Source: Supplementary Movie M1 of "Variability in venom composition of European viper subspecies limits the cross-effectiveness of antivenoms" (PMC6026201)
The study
The authors compare the venoms of two European vipers, Vipera aspis and Vipera berus, in enzyme assays, on cultured neurons and in mice, and test how well two antivenoms counteract them.

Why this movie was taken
It is the reference recording for the cultured-neuron assay, to which the viper venom movies are compared. Primary cerebellar granule neurons from 6- to 8-day-old rats, kept 6-8 days in culture, were moved to a saline solution containing β-bungarotoxin (β-BTx, 0.25 µg/ml), a well-characterised phospholipase A2 toxin purified from the snake Bungarus multicinctus. The cells were filmed live on an inverted microscope with a 63x oil objective. The images are greyscale, and no fluorescent marker is described for this assay. Single panel, 5 frames; the printed clock runs from 0 to 60 min. The interval between frames is not stated. No scale bar is visible in the frames seen.

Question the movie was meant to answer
Does the shape of the neurons and their projections change during exposure to β-BTx, and if so, how, where and when?

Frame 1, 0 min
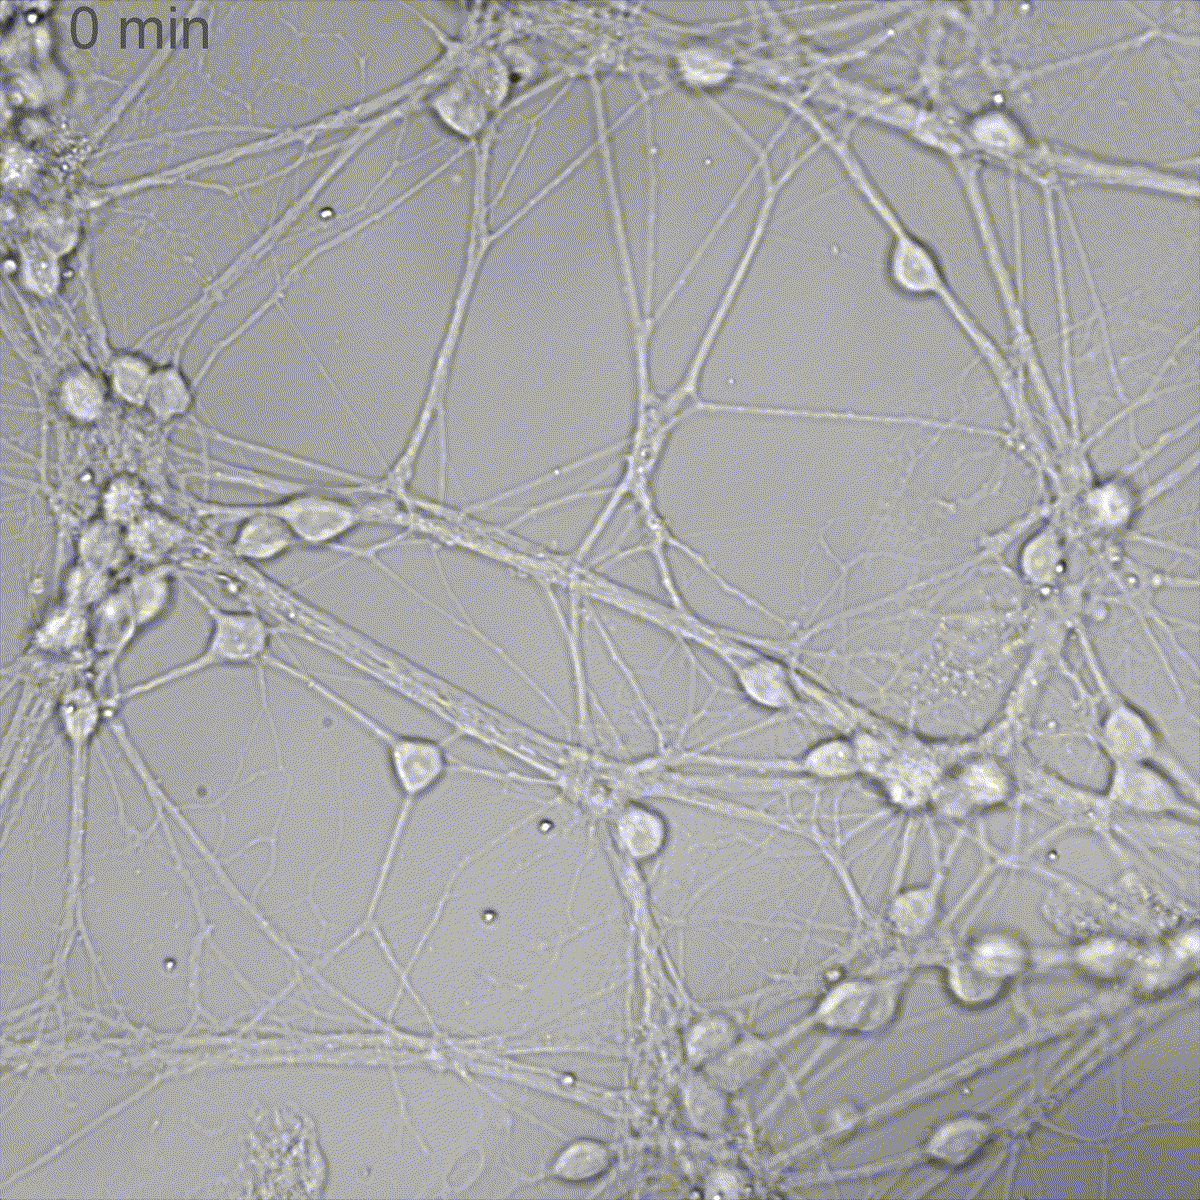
Cerebellar granule neurons have wired themselves into a network here: small round or spindle-shaped cell bodies, alone or in clusters, send out thin neurites that run together as thick bundles and branch into fine single processes across the open substrate. In such cultures these are mainly glutamatergic neurons, whose axons release transmitter from small synaptic swellings where vesicle fusion is balanced by membrane retrieval. A few flat, granular patches beneath the neurites are probably glia or other non-neuronal cells.

β-BTx tests that membrane balance. In other work, its Kunitz-type subunit binds voltage-gated potassium channels, while its phospholipase A2 subunit cuts phospholipids into lysophospholipids and fatty acids. These products favour vesicle fusion, hinder membrane retrieval and let calcium in, so neurites swell focally where synaptic contacts lie. The movie asks whether such bulges appear, and whether cell bodies are spared.

At 0 min the network looks intact. Most neurites are smooth and taut, the fine branches are continuous, and many cell bodies have clear outlines. The slight beading on some processes is probably normal varicosities, and the few small refractile spheres are probably debris, so neither indicates toxin action yet. Unlabelled transmitted light shows shape only, not synapses or release.

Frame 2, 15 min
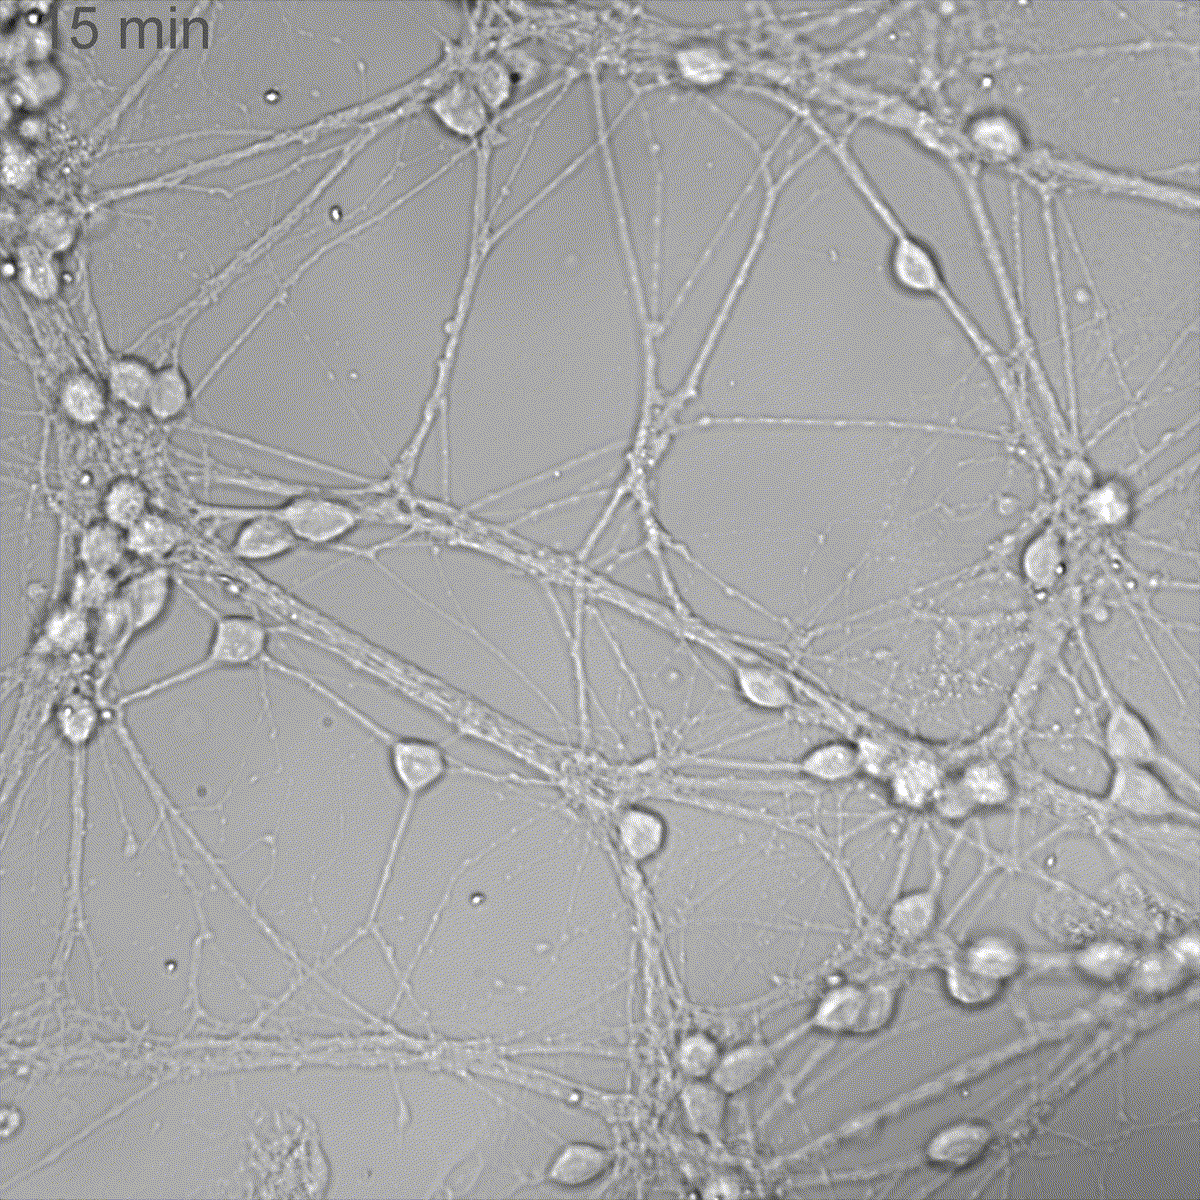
The thinnest neurites are the first to lose their smooth shape, consistent with β-BTx beginning to upset membrane balance along axons and at their terminals. By 15 min, the long single neurite spanning the gap between bundles, almost smooth before, carries about nine distinct beads. Delicate terminal branches over the open substrate have broken up or shortened, some leaving a small knob on a stalk, which suggests retraction. Sturdier branches are also affected: a round bulge now stands out from the thick upright branch left of the central fork.

The beads are probably early swellings where added vesicle membrane is not retrieved, helped by calcium entry; osmotic swelling or cytoskeletal breakdown could look the same. The long neurite has also peeled away from the tip of the fork where it was joined, so adhesion or tension between neurites is changing too.

The thick bundles hold the network together. Cell bodies stay in place without swelling or lysis, but their outlines are already about 10% smaller in area, a general change distinct from the focal beading; a focus difference may add to it.

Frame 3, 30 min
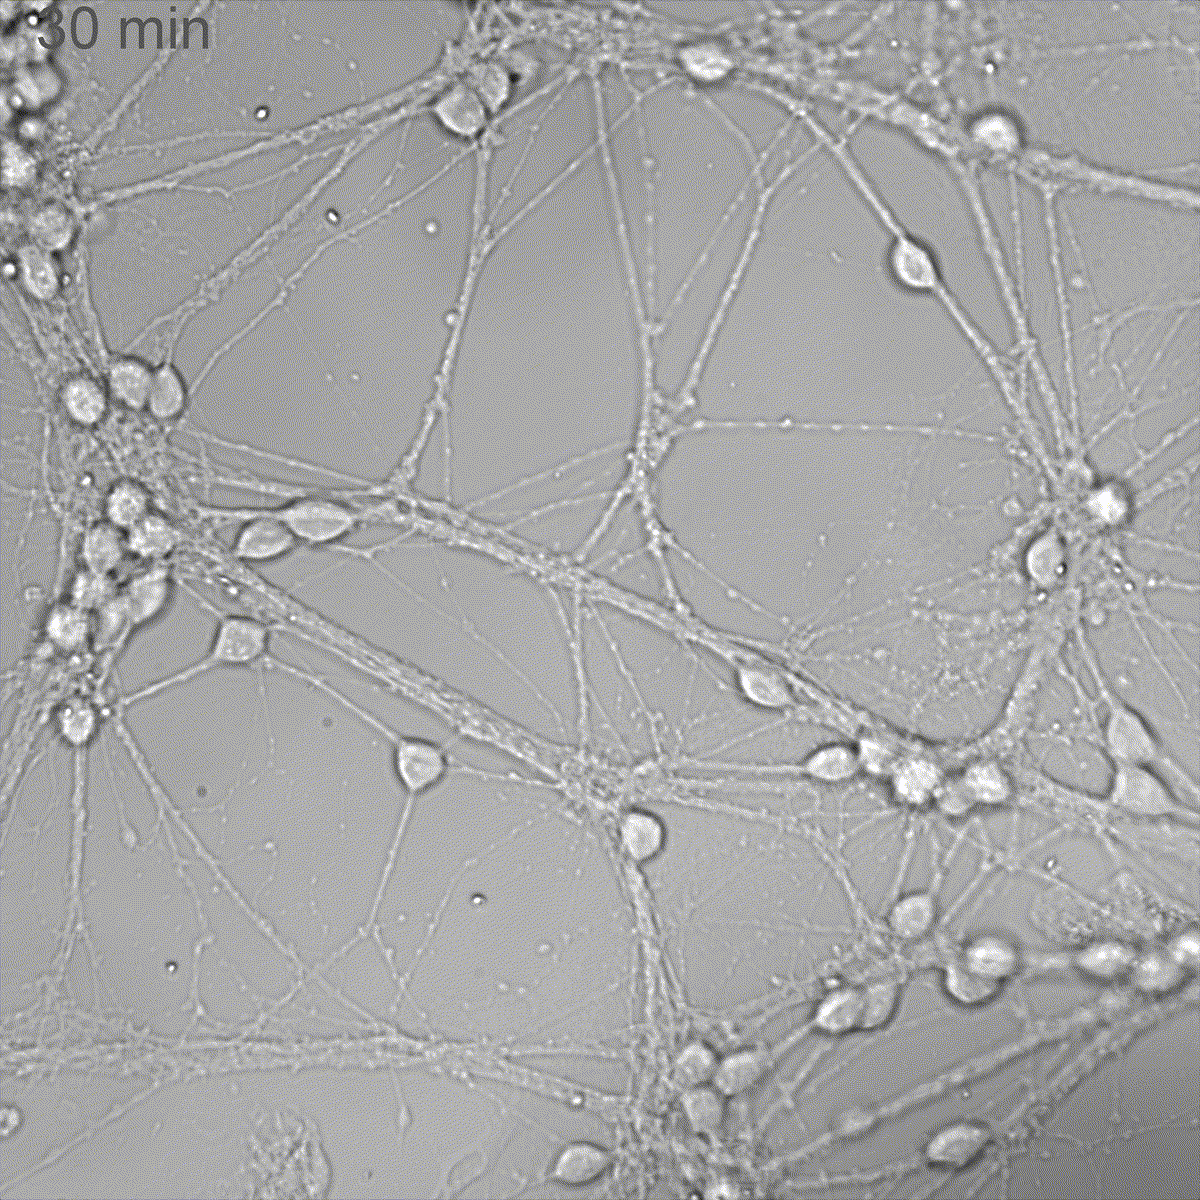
The axons are now swelling more strongly at the points that beaded first, so the change is progressing rather than passing. Along the long single neurite spanning the gap, most beads keep the order they had at 15 min and are about half as strong again in contrast, while the links between them have thinned; one bead now bulges to the side and is clearly the largest. Fine processes below the cell clusters and around the right-hand hub increasingly appear as rows of dots with faint or missing links. Bulges also roughen the thicker branches, including both arms of the central fork.

Beads that strengthen while their links thin suggest membrane and fluid gathering locally, probably at release sites where phospholipase products promote fusion and block retrieval. Material may also be drawn from the links into the beads as microtubule support fails; some of the faintest links may simply be out of focus.

Cell bodies keep their positions and crisp outlines but continue to contract slowly, to roughly 85% of their starting area. The main bundles remain anchored, and there is no sign of general lysis.

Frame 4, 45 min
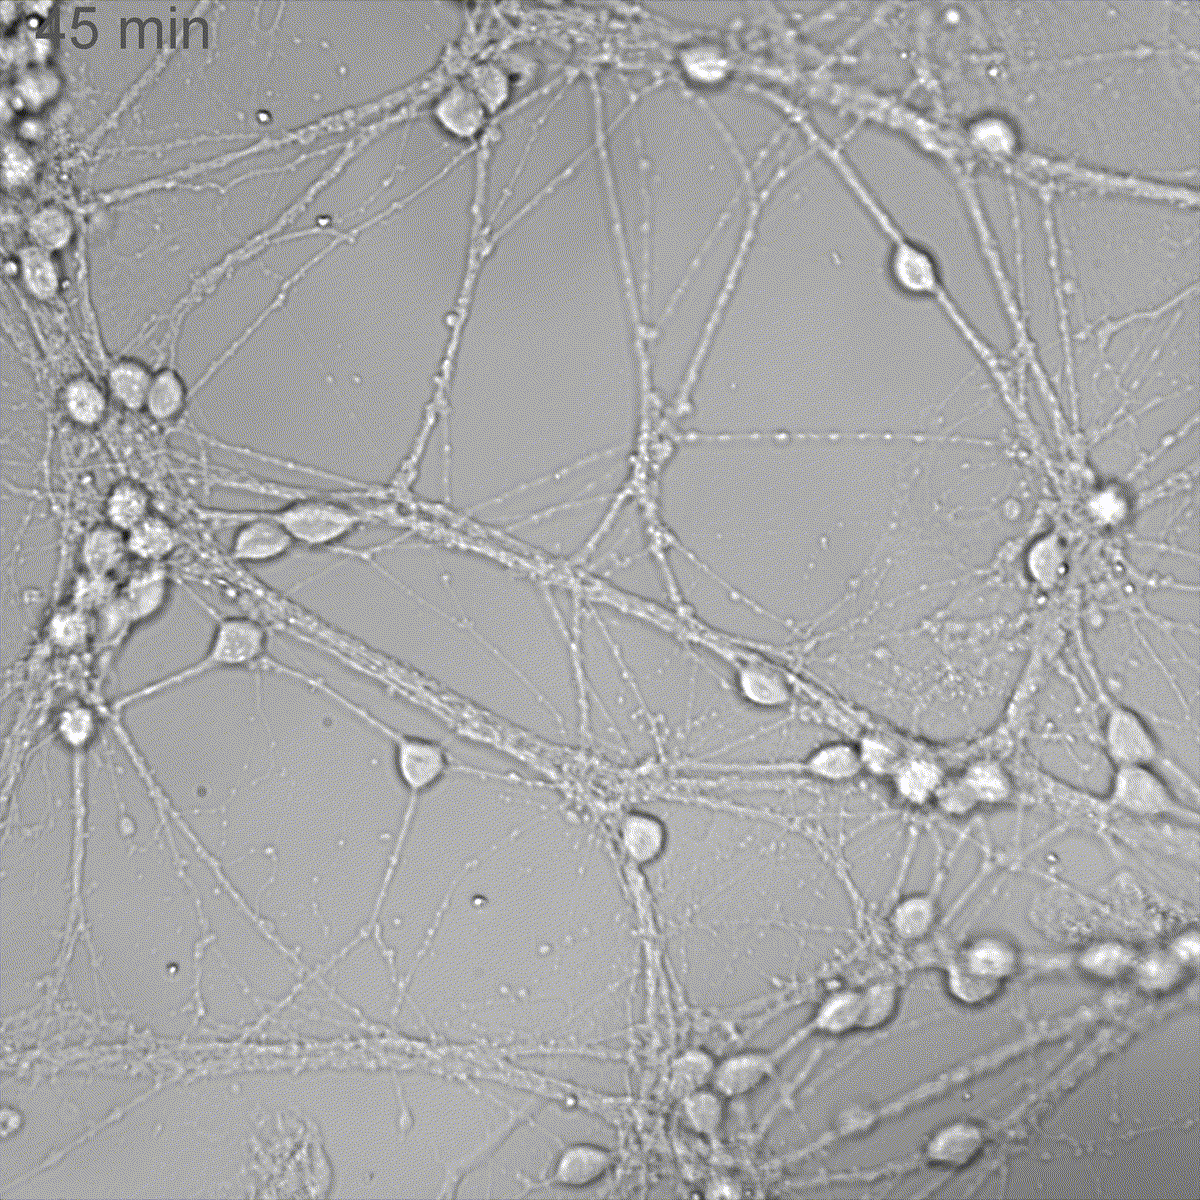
The axons are still swelling at fixed points, and the roughening of sturdier branches deepens. Along the long single neurite spanning the gap, the main beads keep nearly the same order and spacing as at 30 min and are slightly stronger, with links so thin they barely show. Beads that grow in place, rather than travelling, fit membrane and fluid trapped at set sites, probably release sites, better than moving cargo. The forked branches and the upright process running to the right-hand hub, already uneven at 30 min, are now plainly knobbly. Bumps also show midway along the process of the isolated angular neuron, though the part nearest its cell body stays smooth.

The network is shifting mechanically. The long neurite has straightened and meets its left-hand bundle lower down, by about a quarter of a cell-body width, extending the detachment from the fork seen at 15 min. Loss of adhesion or altered tension in weakened neurites could explain this; ordinary neurite movement remains possible.

Cell bodies stay in place and intact but have contracted to about four-fifths of their starting area. The thick bundles hold, and bulging remains confined to projections.

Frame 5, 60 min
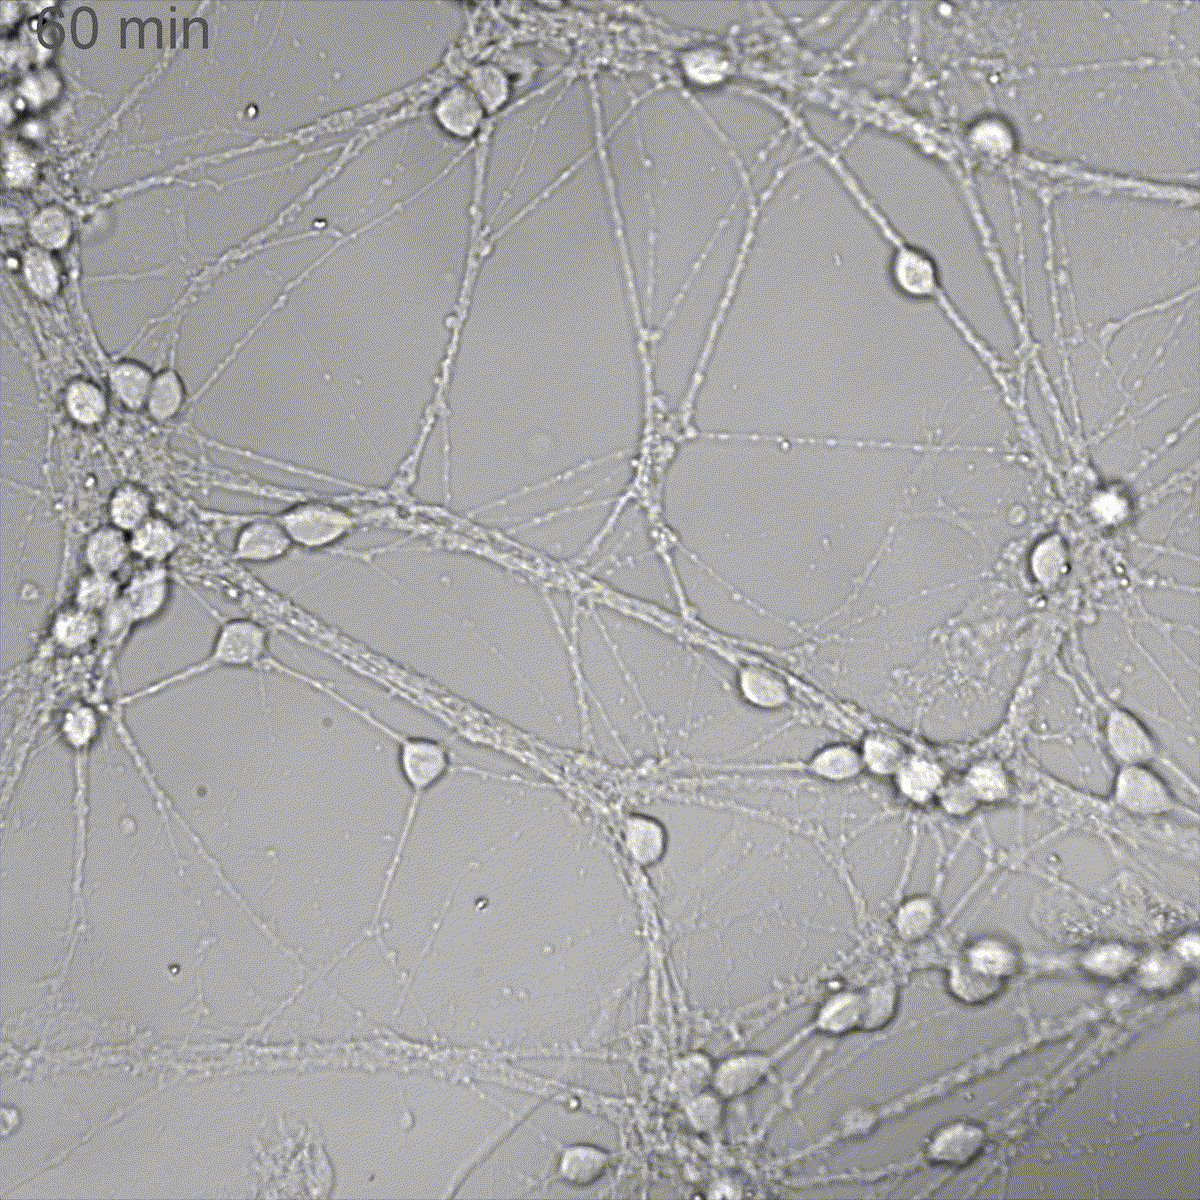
The finest processes are now losing continuity, while bead growth on surviving neurites levels off. Below the paired spindle-shaped neurons, a thin neurite that crossed the gap as a continuous thread at 45 min can be followed for only a short stretch, with isolated dots along its former path. Overstretched links have probably broken or retracted, leaving swellings behind; calcium-activated proteases and microtubule loss could contribute. Fine lower-left branches also fade, but other faint processes have become visible elsewhere, so a focus shift explains some of this.

The long spanning neurite stays connected and is now nearly straight, sloping toward the right-hand hub. Its beads are about as strong as at 45 min, with smaller ones visible between them; the largest, prominent since 30 min, now hangs beside the shaft.

Thick bundles hold, though roughened. Cell bodies remain in place without lysis, but their outlines are about a fifth smaller than at the start. Over the hour, exposed neurons therefore show beading and loss in projections with intact, modestly contracted somata. This fits presynaptic phospholipase action, though shape alone cannot prove failed release.

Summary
Cerebellar granule neurons form a network of cell bodies joined by thick neurite bundles and fine processes. In other work, phospholipase products destabilise the terminal membrane, admit calcium, drive vesicle fusion and hinder vesicle recycling (PMC3873700). At 0 min most neurites are smooth and continuous. By 15 min fine processes are beaded, some delicate branches have shortened to terminal knobs, a thick branch carries a round bulge, and the long neurite spanning the central gap has peeled away from a fork. By 30 min its beads, mostly at the same sites, are stronger and their links thinner. By 45 min sturdier branches are plainly knobbly, and this neurite has straightened and shifted, suggesting altered tension or adhesion. At 60 min bead growth levels off, and several fine links are lost or too faint to follow. Thick bundles stay in place, though roughened. Cell bodies show no lysis, but their outlines shrink gradually, by about a fifth in area over the hour. Trapped vesicle membrane probably explains the beads; osmotic swelling or cytoskeletal failure remains possible.

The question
Yes. The projections change: smooth neurites become strings of bulges, and some fine branches retract or fragment. Changes are clear by 15 min in thin processes and beginning in some thicker branches, strengthen through 30 and 45 min, and include apparent loss of fine links by 60 min. Cell bodies remain in place and intact but contract modestly. The 0, 15 and 30 min frames show onset best; 45 and 60 min show spread and loss. This movie has no toxin-free control, but in the study's companion recording of other V. aspis venom fractions, also imaged every 15 min, neurites stay smooth for 90 min. Handling and imaging alone are therefore unlikely to cause the beading. Cell bodies there shrink by a similar amount over the first hour, so the contraction cannot be credited to β-BTx. The movie answers shape, place and approximate timing clearly, but cause only partly: 15-min gaps hide exact onset, and focus shifts affect faint processes. It does not show whether bulges are synapses.

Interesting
First, the isolated angular neuron in the lower left keeps a smooth process next to its cell body, while bumps appear midway along it by 45 min and thinner processes bead from 15 min. Dendrites or proximal segments may resist swelling, or thicker neurites may simply hide it. Confidence is moderate; live axonal and dendritic markers with a presynaptic label would test this.

Second, a fine branch below the lower-left bundle becomes a stalked knob by 15 min, and by 60 min the knob looks isolated. This could be retraction followed by stalk breakage. Confidence is moderate, because the stalk may only have left focus. Membrane-labelled z-stacks, with and without calpain inhibition, would show whether it breaks.

Third, beads on the long spanning neurite strengthen at nearly fixed sites while the links between them thin. Release sites may trap membrane there, or a failing cytoskeleton may let material collect in beads at the expense of the links. Confidence in the fixed sites is high and in the cause low. Following membrane and microtubule labels together with a vesicle marker, in saline alone and with catalytically inactive toxin, would distinguish these.

